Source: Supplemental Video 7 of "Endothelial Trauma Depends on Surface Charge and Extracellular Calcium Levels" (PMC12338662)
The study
The authors expose endothelial cells to histones, positively charged proteins released into the blood in trauma and sepsis, and study how calcium entry, extracellular calcium and membrane charge relate to the cells' responses. Ionomycin, which raises intracellular calcium, is the comparison treatment.

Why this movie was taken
It is one of several live recordings used to describe plasma membrane behaviour after histones. Cells are cultured human endothelial cells (EA.hy926) with FM1-43, a dye that fluoresces when inserted in lipid membranes; it does not normally cross intact membranes, but can stain internal membranes of damaged or permeabilised cells. The methods give 50 µg/mL histones; the calcium level for this movie is not stated. Top: full field in greyscale, about 490 µm wide, with a box. Bottom: the boxed region enlarged (about 70-97 µm wide), in false colour, apparently dark blue to green to white with increasing brightness. Both panels are drawn in tilted perspective. The recording lasts 20 min, played at 96x; its start relative to histone addition is not stated.

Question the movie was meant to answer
How do the membranes, shape and dye signal of endothelial cells behave over time after histones, in the boxed region and across the field?

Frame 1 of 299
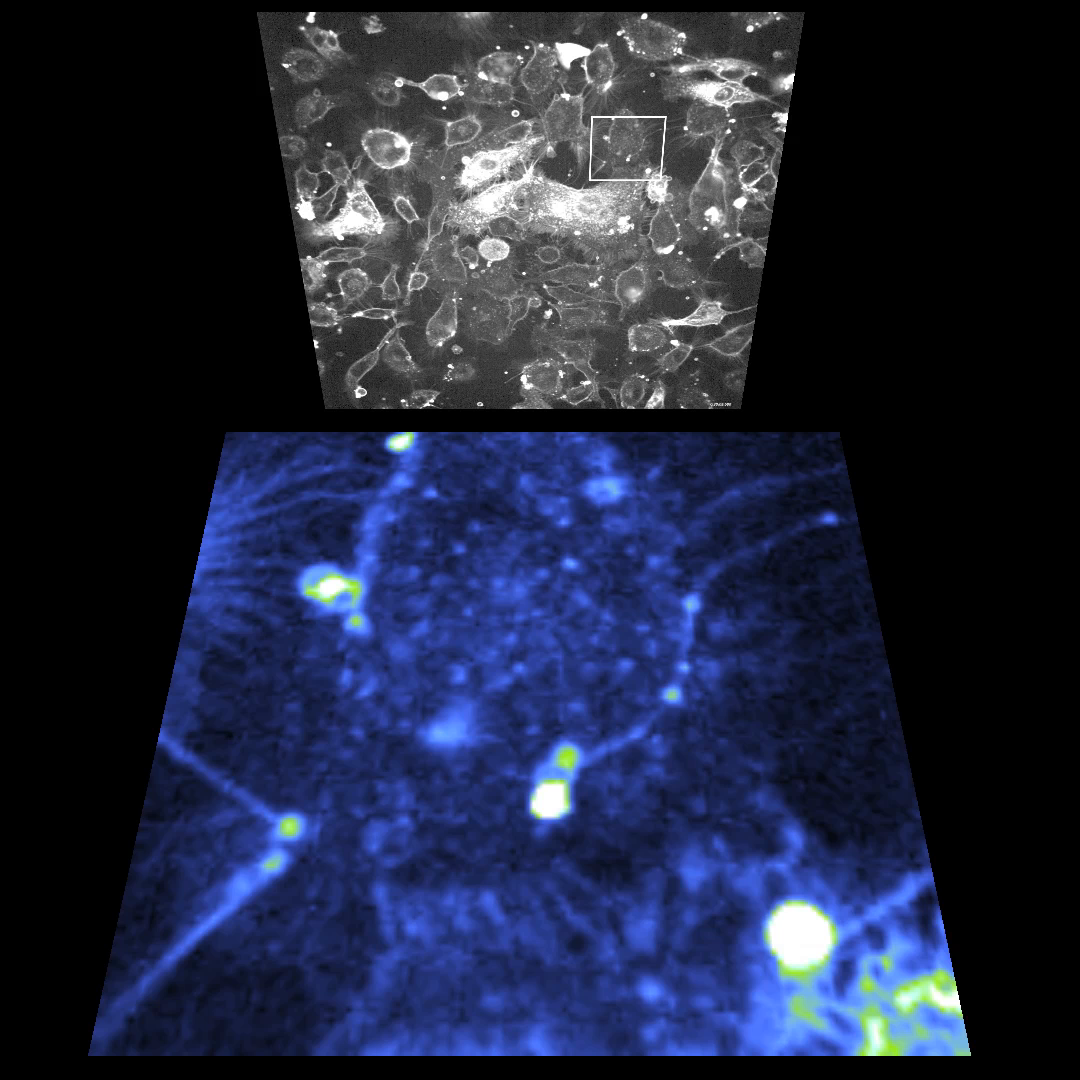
Endothelial cells normally lie flat and joined edge to edge as the barrier lining a vessel, and their plasma membrane keeps calcium about ten-thousand-fold lower inside than outside. Histones are strongly cationic and in other work bind membrane phospholipids, alter permeability and let calcium in [PMC5520745]; this recording asks what the membrane then does. FM1-43 outlines intact cells and reaches internal membranes by endocytosis or, much more strongly, through a damaged surface.

The response is already under way. Many cells carry dye mainly at their rim, suggesting a surface that still excludes it, while a central cluster and scattered others are bright throughout, so their internal membranes are probably exposed to dye. Another recording from the paper, titled as after histone application, shows this same field over the preceding 30 minutes or so: the cells were more spread, the gaps widened as they drew back, and the cluster filled only in the last ten minutes or so. The rounded and spindly shapes, gaps and thin processes are therefore at least partly retraction.

In the boxed region, a thin, spread cell has only faint, speckled staining, from endocytic vesicles or small surface folds. Fine fibres fan out beside it, and beaded membrane threads, probably retraction fibres or tethers, end in bright swellings that could be blebs, shed vesicles or debris. A neighbour at its lower corner has bright, netlike internal staining, so it is probably already permeabilised.

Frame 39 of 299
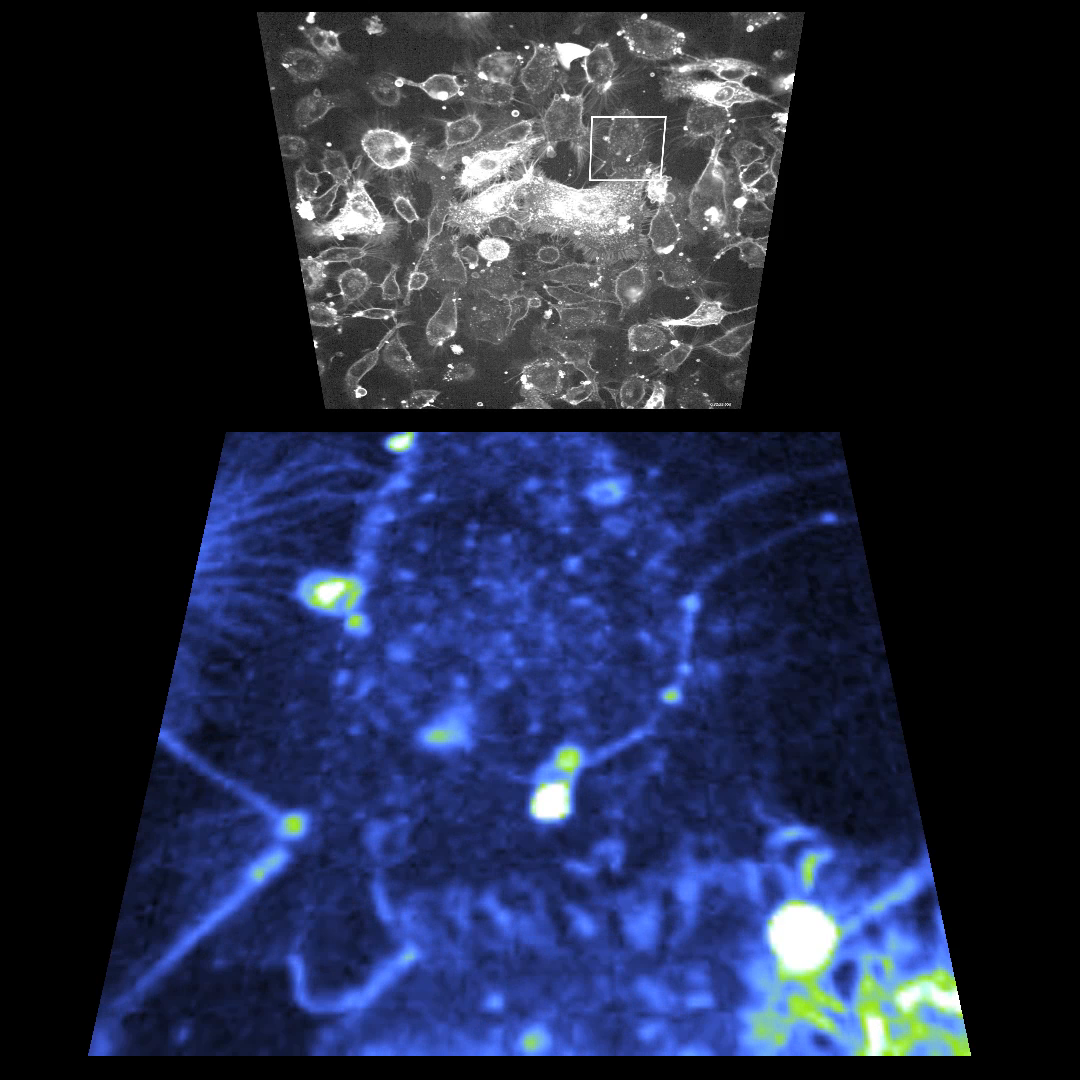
Over about 2.5 minutes, membrane remodelling is concentrated at the edges of the cells along the bottom of the boxed region. Beside the large bright sphere, a faint peak of membrane rises first, then curls into arc-shaped folds that brighten late. Farther along the same margin, a thin, curved contour roughly 10 µm across pushes out mostly in the second half of the interval, enclosing a dim interior. These could be actin-driven ruffles or lamellipodia, or pressure-driven blebs; FM1-43 cannot separate them. Folded membrane stacks dye, so the bright arcs need not mean new damage. Netlike staining in the corner cell also strengthens modestly, consistent with more dye reaching internal membranes. If the folds belong to that cell, its surface is still remodelling despite probable permeabilisation.

The thin, spread cell stays speckled with no flooding by dye, so its surface probably still excludes FM1-43, and its beaded threads barely move, as anchored remnants would. Elsewhere dye keeps entering cells that had begun to fill: the rounded cell left of the central cluster brightens inside, as do a small rounded cell below the cluster and the cluster's right-hand part. These cells keep their outlines, so internal loading here proceeds without visible collapse.

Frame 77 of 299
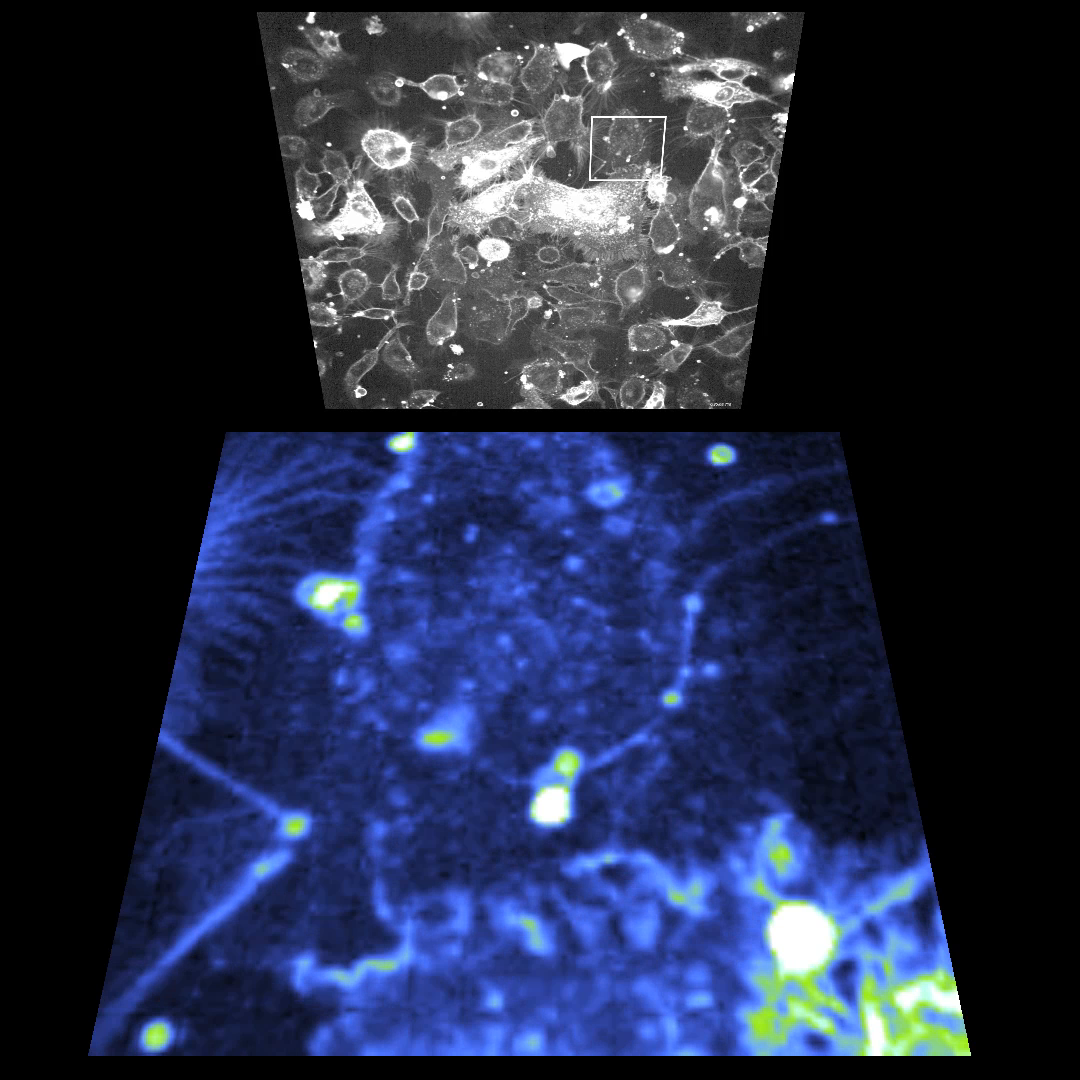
The cell margin along the bottom of the boxed region keeps ruffling over these 2.5 minutes. The curved contour noted earlier brightens, loses its bowl shape and crumples into a wavy ridge. That looks more like a thin sheet folding back than a pressurised bleb, which would stay rounded. Farther along, a small hook of membrane grows into an arch, then lengthens late into a ridge joining a brighter knot, while a short fold nearby also brightens. Around the large sphere, the pointed fold thickens into a lump. Shifting folds over minutes suggest actin remodelling, possibly calcium-driven, though neither is measured here; stacked membrane could explain the brightening without new leak.

The thin, spread cell still shows speckles without flooding. Two bright spheres arrive, possibly shed vesicles, but no cell is seen releasing them. Across the field, dye entry reaches new cells. A cell near the field's lower edge goes from rim-stained to bright throughout over about two minutes, and its margin bulges into lobes, probably blebs, while its nucleus stays dark. A thin, spread cell beside the upper part of the cluster gains bright puncta, and the rounded cell left of the cluster goes on filling. Neighbours between them stay dim, so the barrier fails cell by cell.

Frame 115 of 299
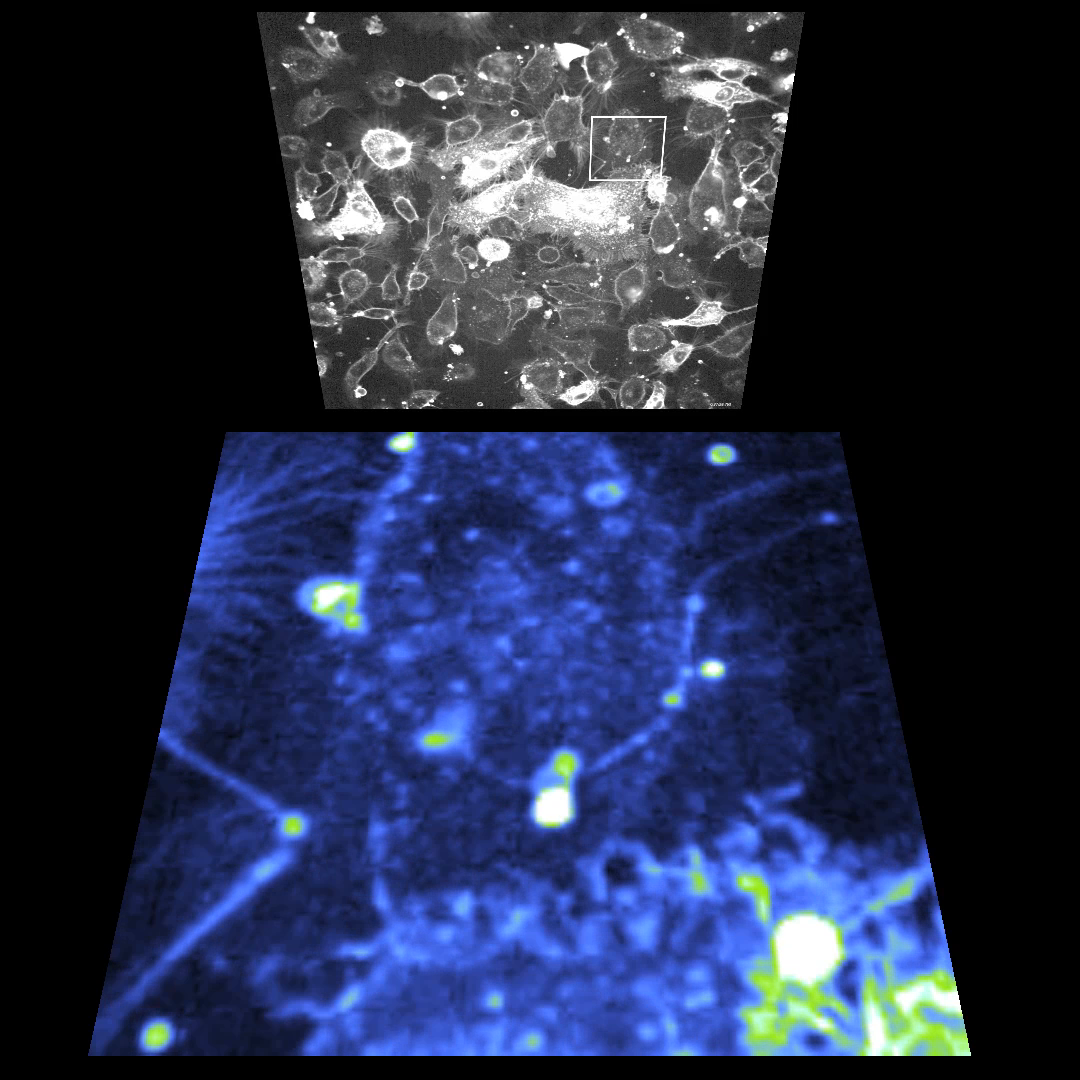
The ruffling margin along the bottom of the boxed region keeps turning over its membrane, and one fold now curls into a ring. The arched ridge bends back on itself and, by the second half of these 2.5 minutes, forms a ring about 5 µm across around a dark hollow of about 2.5 µm. This resembles a cup-shaped ruffle, the kind that can seal into a macropinosome in other cells, but no uptake is seen, and a bleb in cross-section would look similar. Meanwhile, the wavy ridge farther along shortens early, briefly brightens, and then merges into the margin, supporting a collapsing sheet. The lump beside the large sphere unfolds into lacy folds that spread outward, so it was a transient ruffle too.

Next to the beaded thread, a dim dot brightens steeply in the first half, then stays bright in place. A swelling bleb, a docked vesicle or a shift in focus could explain it. The thin, spread cell still appears to exclude dye. Toward the field's lower right, however, another spread cell loads its interior over the whole interval while its nucleus stays dark and its outline holds, and a cell at the left edge does the same, so dye entry continues one cell at a time.

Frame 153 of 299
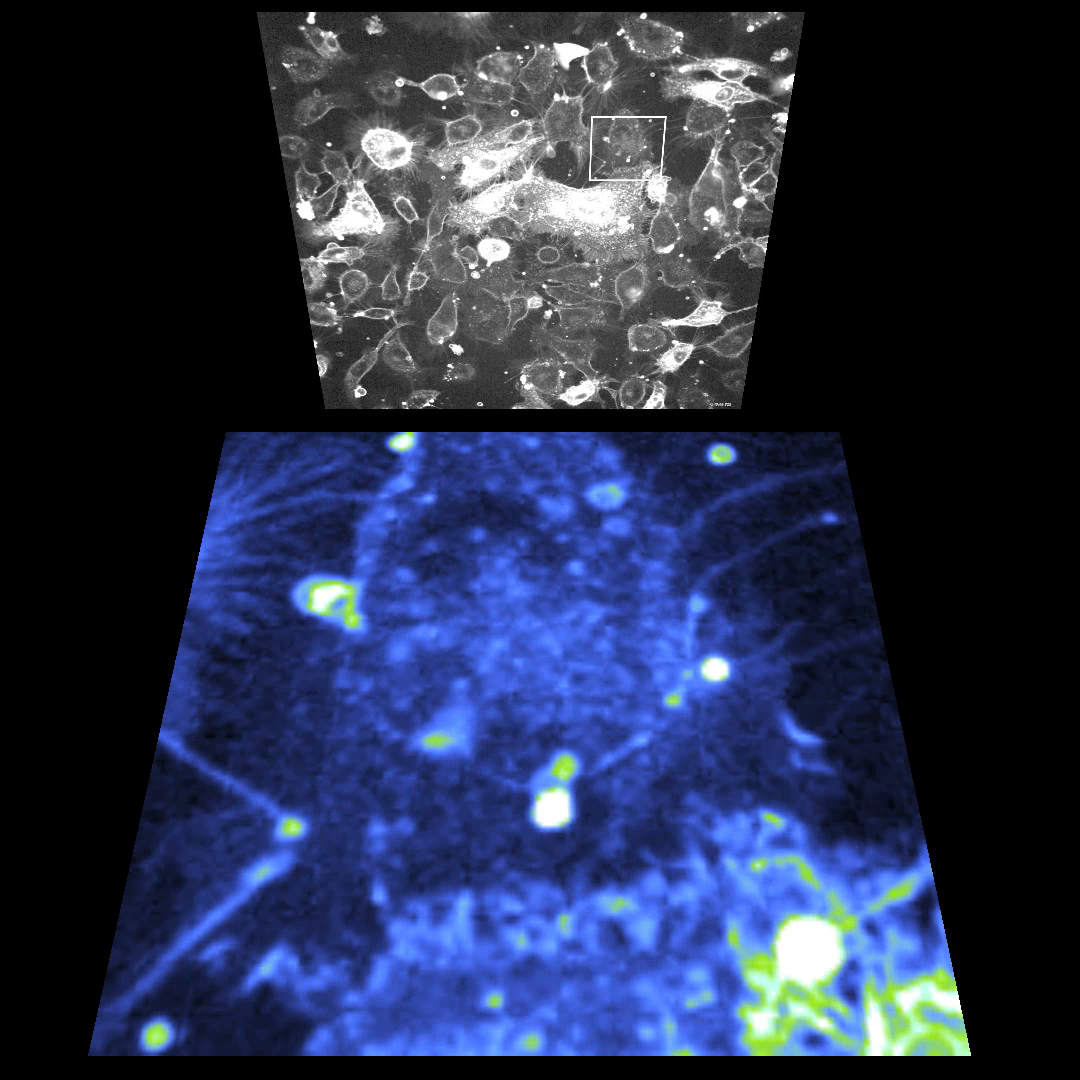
A cell at the field's left side blebs and then becomes permeable, the clearest event of these 2.5 minutes. A small bulge appears on its margin near mid-interval and swells within about a minute into a smooth, dim-centred dome about 12 µm wide, the shape expected when pressure lifts membrane off the cortex. The cell's interior starts to brighten roughly half a minute after the bulge, beside a nucleus that stays dark. The order suggests that local detachment of membrane from cortex accompanies or precedes the leak, though both could follow a calcium rise that is not measured.

In the boxed region, the ring noted earlier opens and collapses within about a minute. No sealed vesicle is left where the hollow was, so macropinosome formation is not supported. A bright arc then appears farther in from the edge and breaks up, consistent with ruffles sweeping rearward, and folds beside the large sphere re-form repeatedly, so the actin machinery probably still has energy. Two short, curved folds also emerge beyond the beaded thread, probably at the outer edge of the thin, spread cell. That cell's central staining becomes hazier and modestly brighter, mainly in the second half, from early dye entry, endocytosis or a small focus shift. The dot beside the thread enlarges to nearly 3 µm while staying round and anchored, which favours a swelling bleb.

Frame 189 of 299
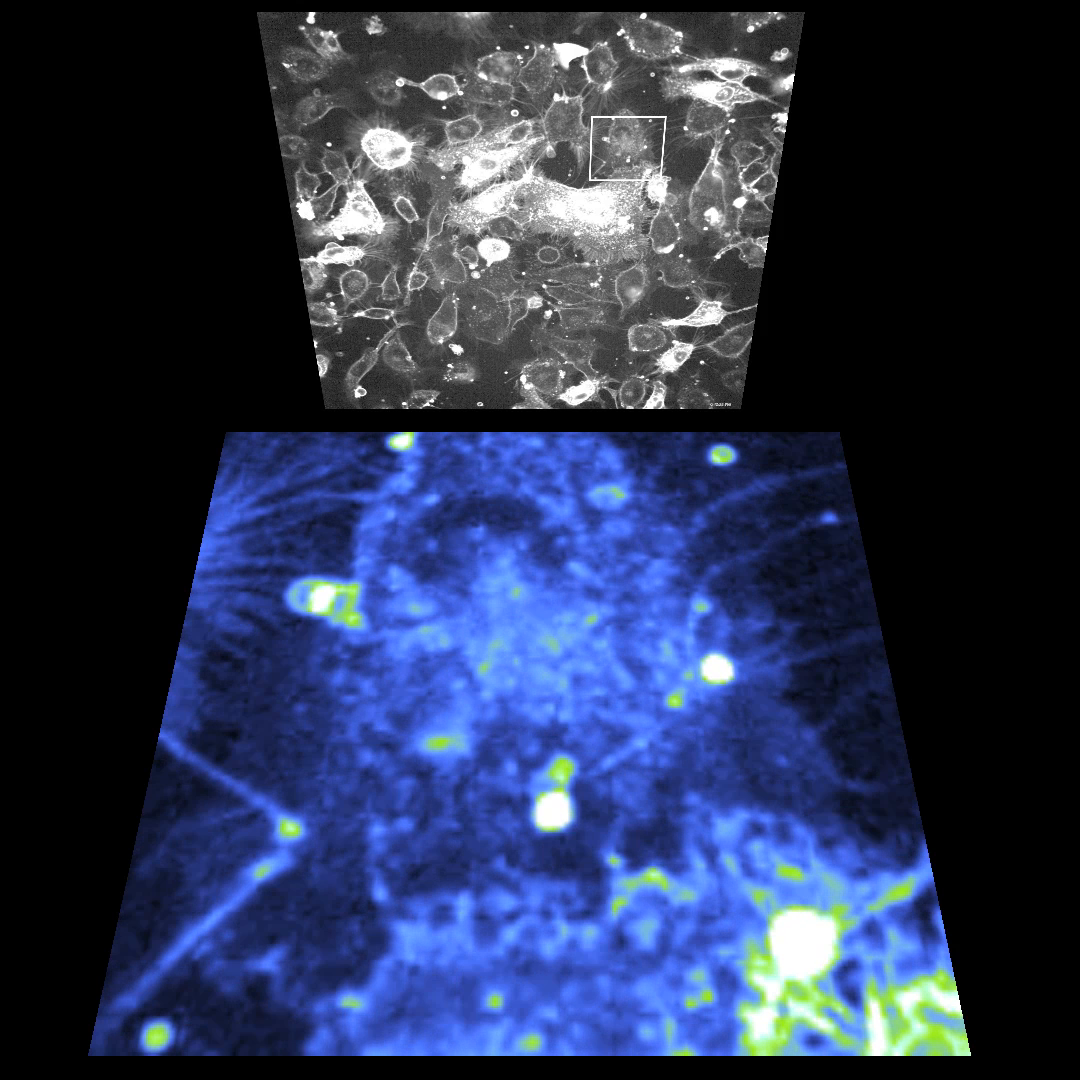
The thin, spread cell is now taking up FM1-43 more clearly. Its central staining rises steadily through these 2.5 minutes, and several brighter puncta appear within it late on. A dark crescent beside the haze, probably the part of the nucleus not covered by stained membrane, stands out more sharply, so the dye seems to collect in perinuclear membranes such as endosomes, Golgi or ER. A slow, punctate rise fits endocytosis or a small leak better than abrupt rupture. The fine fibres nearby also look crisper, so a slight focus change may contribute, but the brightening has continued from the previous interval.

The blebbing cell at the field's left side finishes filling much faster: its interior becomes almost uniformly bright, the first dome persists without retracting and a second bleb stands out on the opposite margin. Lasting blebs suggest the cortex is not re-forming beneath them. A small cell near the lower left also begins to brighten.

Beyond the beaded thread, the two curved folds fade as a dim sheet edge becomes visible there, probably a ruffle flattening into a lamella. Along the bottom margin, one fold brightens, pushes outward and bends into an arch with a short spike, while the peaks at the far end subside. Edge remodelling therefore continues as dye enters.

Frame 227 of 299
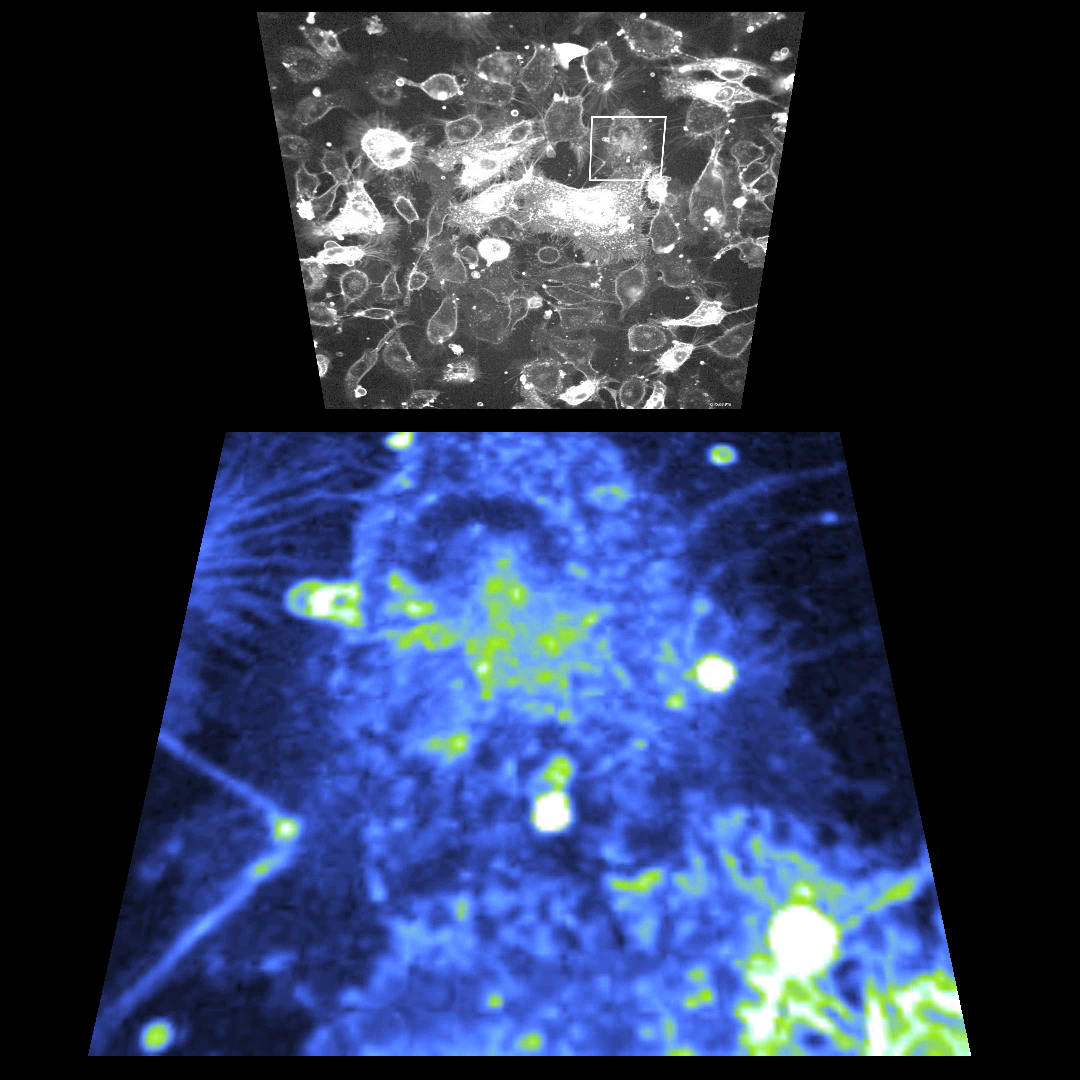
The thin, spread cell keeps loading its internal membranes with FM1-43, at much the same pace as before. Over these 2.5 minutes the perinuclear staining rises steadily, without a sudden jump, from a haze with a few puncta to a connected cluster beside the dark nucleus, with separate patches and short rods around it. Many of these structures brighten in place rather than travelling in from the edge. That favours dye crossing the surface and partitioning into existing Golgi, ER or mitochondrial membranes, although endocytic delivery to a perinuclear compartment remains possible. Entry need not mean a tear: in sensory neurons FM1-43 also passes through open mechanosensitive channels [PMC1779769]. Fixed spheres nearby change far less, so a focus shift is now a weaker explanation.

The cell keeps its outline and is still much dimmer than the corner cell, so its barrier is probably failing gradually rather than rupturing. Along the bottom margin, the arch flattens early into a short ridge, and folds beside the large sphere rearrange more slowly than before.

Near the lower left of the field, the small cell that had begun to brighten now fills with dye, its nucleus left as a darker oval and fine fibres showing around it. Most cells between stay dim, so susceptibility or timing differs between neighbours.

